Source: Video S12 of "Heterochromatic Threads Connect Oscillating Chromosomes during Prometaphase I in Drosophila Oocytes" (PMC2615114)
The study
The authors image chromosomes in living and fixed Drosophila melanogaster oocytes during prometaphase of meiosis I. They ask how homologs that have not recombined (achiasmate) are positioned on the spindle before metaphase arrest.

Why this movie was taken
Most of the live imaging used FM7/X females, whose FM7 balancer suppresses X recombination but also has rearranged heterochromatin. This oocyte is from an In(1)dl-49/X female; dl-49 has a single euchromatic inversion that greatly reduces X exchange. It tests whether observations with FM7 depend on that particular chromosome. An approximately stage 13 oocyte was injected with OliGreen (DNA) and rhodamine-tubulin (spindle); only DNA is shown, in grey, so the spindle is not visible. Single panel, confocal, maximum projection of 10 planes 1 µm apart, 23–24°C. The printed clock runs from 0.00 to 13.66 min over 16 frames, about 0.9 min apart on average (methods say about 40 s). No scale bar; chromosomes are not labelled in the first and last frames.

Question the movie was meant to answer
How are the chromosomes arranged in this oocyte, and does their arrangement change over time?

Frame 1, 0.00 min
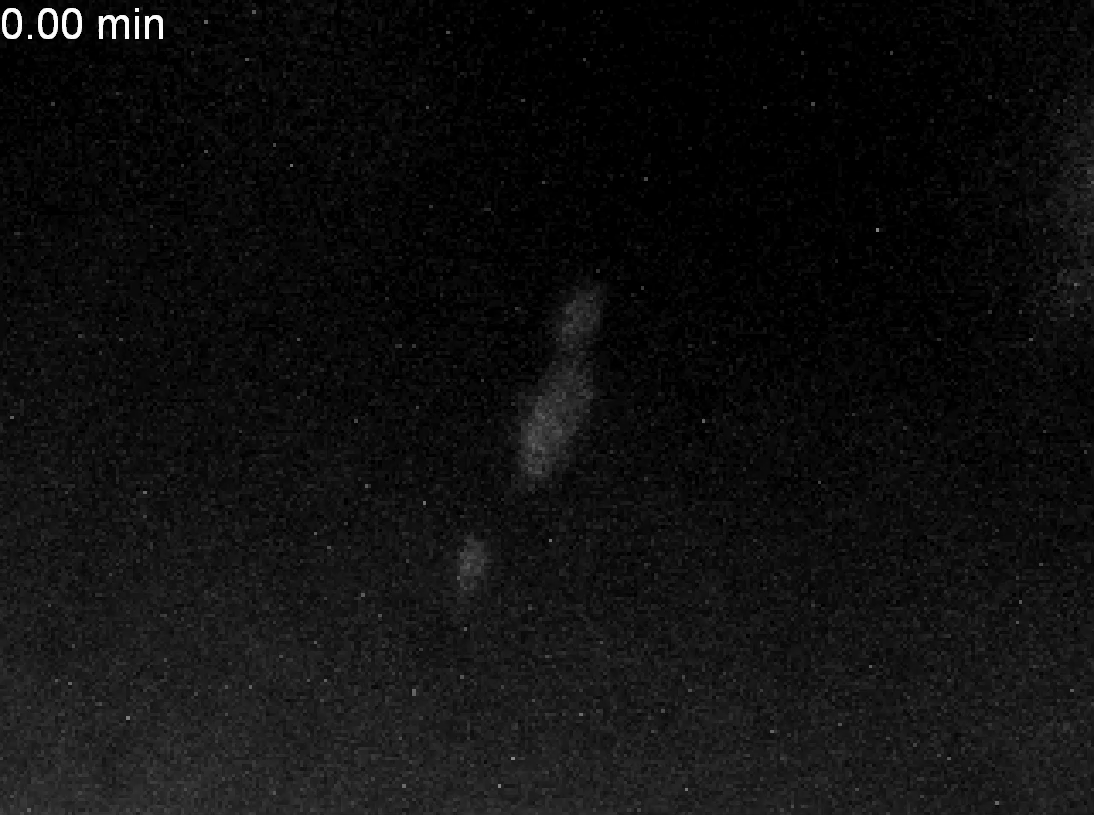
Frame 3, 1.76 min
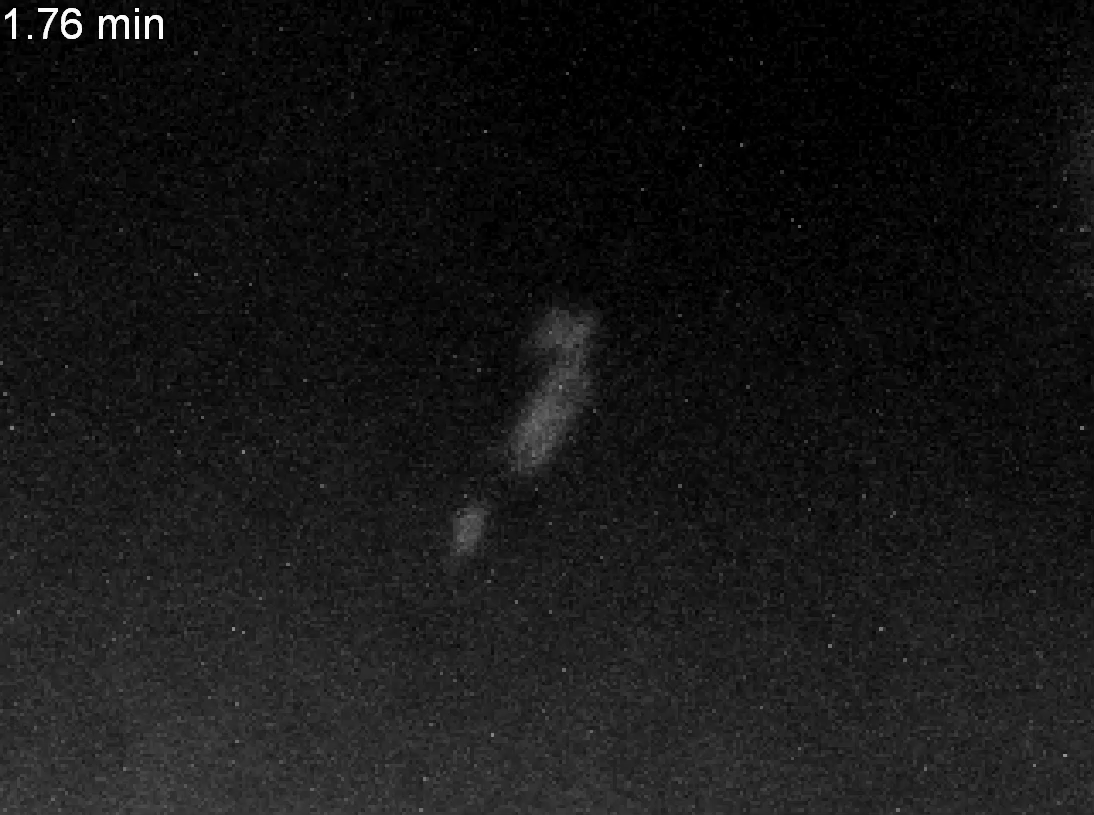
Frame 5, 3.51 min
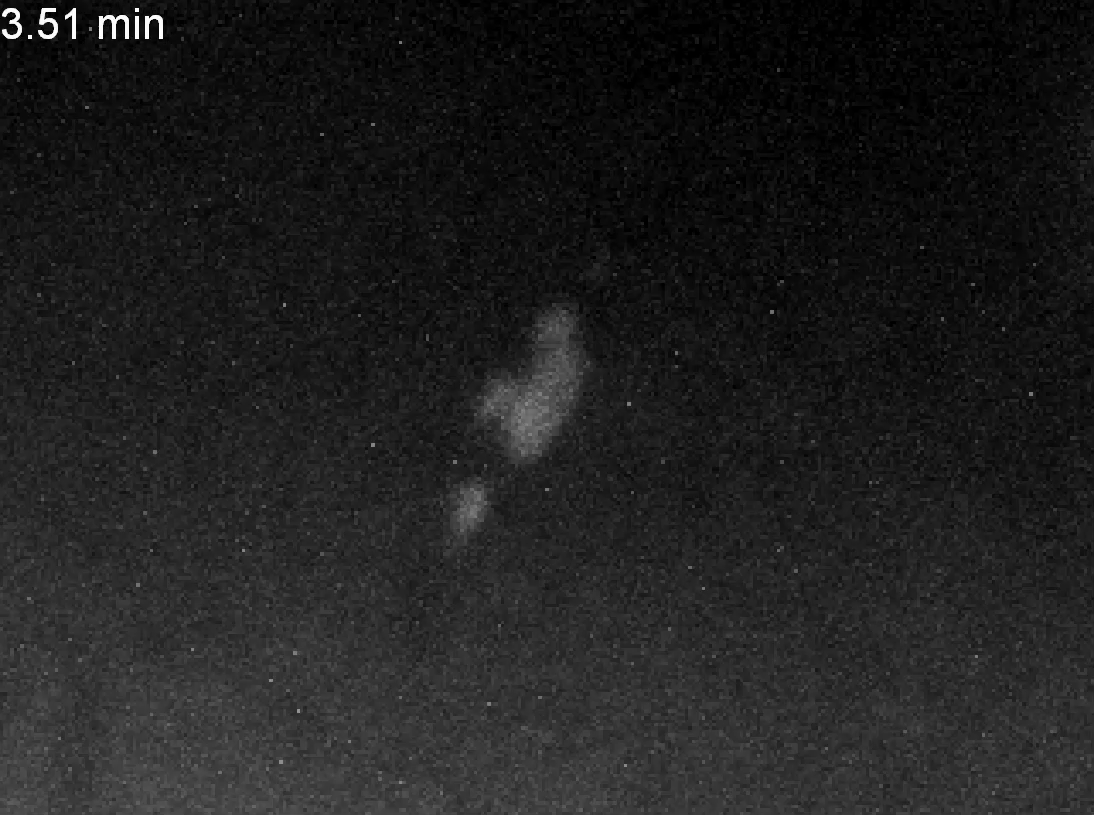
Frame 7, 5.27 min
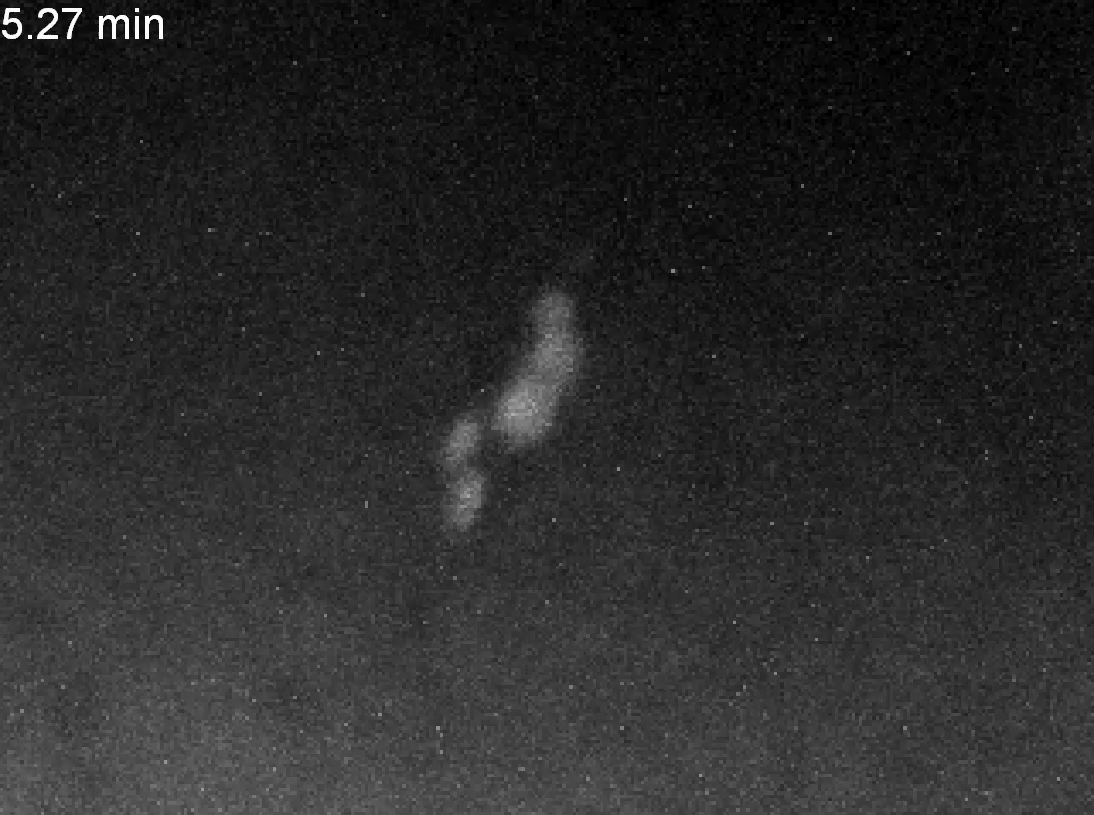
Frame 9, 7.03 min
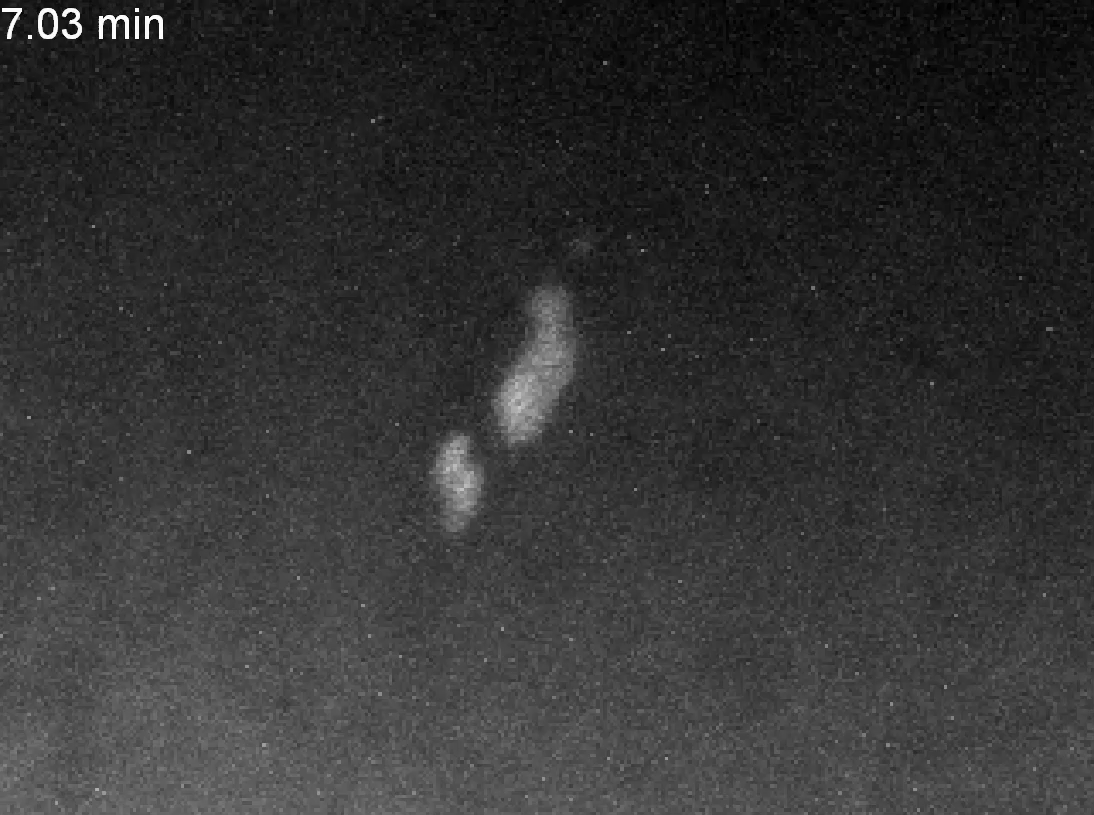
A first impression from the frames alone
A probable achiasmate X changes half-spindles by passing along the outside of the autosomal mass. Frames: the hooked tip at 1.76 min becomes a shoulder at 2.64, a knob at 3.51, a bridged projection at 4.39 and a separate body beside the compact body at 5.27 min. All of these lie on one flank. Established: achiasmate homologs are mobile in prometaphase and can lie on the same side of the main mass. The background does not explain how one passes the crowded plate. Inference: the chromosome travels laterally along the surface of the mass, perhaps carried on peripheral microtubules or drawn by a tie to its partner. Because it moves toward the other homolog and stops beside it, the move looks partner-directed, but kinetochore pull toward the same pole would look similar. Identity rests on DNA content only.

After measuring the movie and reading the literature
Unpaired X crosses beside the other chromosomes
In this one fly oocyte a small chromosome, very probably an X, slides past the side of the main chromosome cluster within the spindle outline to join its partner; the authors already reported this crossing and described the same kind of path in another oocyte.

Untested first: X identity, depth and force cannot be examined here. There is no X or centromere label and no z-stack, so the cause of the movement stays open. What follows concerns one event in one oocyte, with comparison to three others.

What is seen: a small body leaves the upper end of the chromosome cluster, slides down its left flank and joins a similar body below. With spindle edges from Video S11, the same acquisition, the left third of the spindle holds one unbroken stripe of DNA descending from y = 305 to 462 px in frames 1-9 and slowing as it nears the partner; the right third has none. One chromosome merging while another leaves should give a gap or jump. A lobe with about 10% of the DNA stays at the upper end, so the first reader's lobe was not the mover alone, and this rival is unlikely but not excluded.

The mover has 11-13% of the DNA, as expected for an X. The joined pair has 27-33%, somewhat more than two Xs should, so intensity alone does not settle identity. The authors call it an X.

The path is beside the autosomes but within the spindle outline: mover at 0.30-0.36 of spindle width, autosomes at 0.70-0.77. The partner keeps its distance from its pole while the spindle shortens by almost a fifth, which accounts for part of the approach.

Does it repeat? A flank passage is visible in 3 of 5 crossings inspected, in 3 of 4 oocytes: this one, S7 and S10 frames 46-53. In S9 and S10 frames 68-76 the X fuses with the mass and the route is not resolved. So a flank route can occur; it is not shown to be the rule. The side taken looks like the roomier one, but in S7 and S10 this rests on weak, partly contaminated tubulin edges, and in S10 the mover reaches or passes the tubulin edge. Partner-directed motion is not supported as a rule, because an X in S10 also crosses away from its homolog.

The source paper, the nearest one opened, already states this crossing, describes an X that "crawls along the top of the autosomes", speaks of movement along one arc of the spindle, and draws achiasmates beside the autosomes in Fig 9. Its Discussion offers re-attachment, polar ejection force, lateral contacts and threads. What is left as new is a measured lane and speed in one dl-49 oocyte: a minor detail.

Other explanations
1. Two chromosomes, one merging as another leaves. For: a lobe stays at the upper end; z is lost. Against: no gap or jump in the flank stripe, which already exists in frames 1-3. Likelihood 0.08. Not excluded without z or label.
2. Mover is an autosome. For: the paper reports autosome slippage. Against: 11-13% of DNA versus roughly 17-19% for an autosomal homolog (established knowledge); its partner is of similar size. The joined pair at 27-33% is somewhat above the 24% expected for two Xs, which speaks mildly against my reading or shows the limits of projection intensities. Likelihood 0.05.
3. Tether to the partner as main force. For: it ends at the partner; threads are seen in fixed oocytes. Against: no thread is seen here, it slows near the partner, and in the S10 nod mutant an X crosses away from its partner. Likelihood 0.25; not separable from poleward pull.
4. Spindle shortening or tilt. Explains part of the approach in the image but not the mover passing from above to below the mass. Likelihood 0.03.
5. Travel on the outer spindle surface. Against: 0.30-0.36 of width in S12. For: in S10 frame 48 the mover overlaps or projects beyond the lower tubulin edge. Depth is unknown, so it stays open.

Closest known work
PMC2615114 (opened; the source, nearest): same crossing in this oocyte and same type of path in an FM7/X oocyte. Left as new: only the measured lane, speed profile and off-centre mass in the dl-49 oocyte.
PMC2631148 (opened; commentary): same-side Xs and threads; crane-fly fragments crossing to a tethered partner. No path.
PMC4608789 (opened at passages): ROD-bearing kinetochores migrate across the karyosome in Drosophila oocytes, dependent on CENP-E. Related re-orientation, not an achiasmate X path.
PMC4321026, PMC4207608 (opened at passages): achiasmate configurations and heterochromatin separation; no path in the passages read.
PMC4481507, PMC8218814 (abstract openings only): lateral bundles in C. elegans oocytes; tethered crane-fly fragments.

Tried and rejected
Threshold segmentation merged mover and mass in frames 2-6, so lanes were used. The script of a check crashed at frame 12, before its speed and tubulin-profile parts; hand-read positions there agree with the automatic peaks of a check to within about 6 px. S9 was unreadable at gain 1.8 and re-viewed at 0.7: the mass fuses in frames 4-6 and a body emerges at the left in 7-9, with no resolved flank path.
Free-lane test in other oocytes: in S10 frames 48-53, mid-mass DNA edges are about -30 to +25 px and tubulin edges about -20 to +40, free side below, where the mover goes; but a tubulin-bright droplet lies on that side and the mover sometimes adds to the DNA width. In S7, tubulin extends further on the upper side, where the X crawls, but edges jump (-31 to -55) with weak signal. Weak support only.
The idea that the partner comes to meet the mover was dropped: its distance from its pole hardly changes. A general claim that crossings aim at the partner was dropped: one of the crossings inspected in S10 goes away from it, and the S9 separation does too according to the authors.

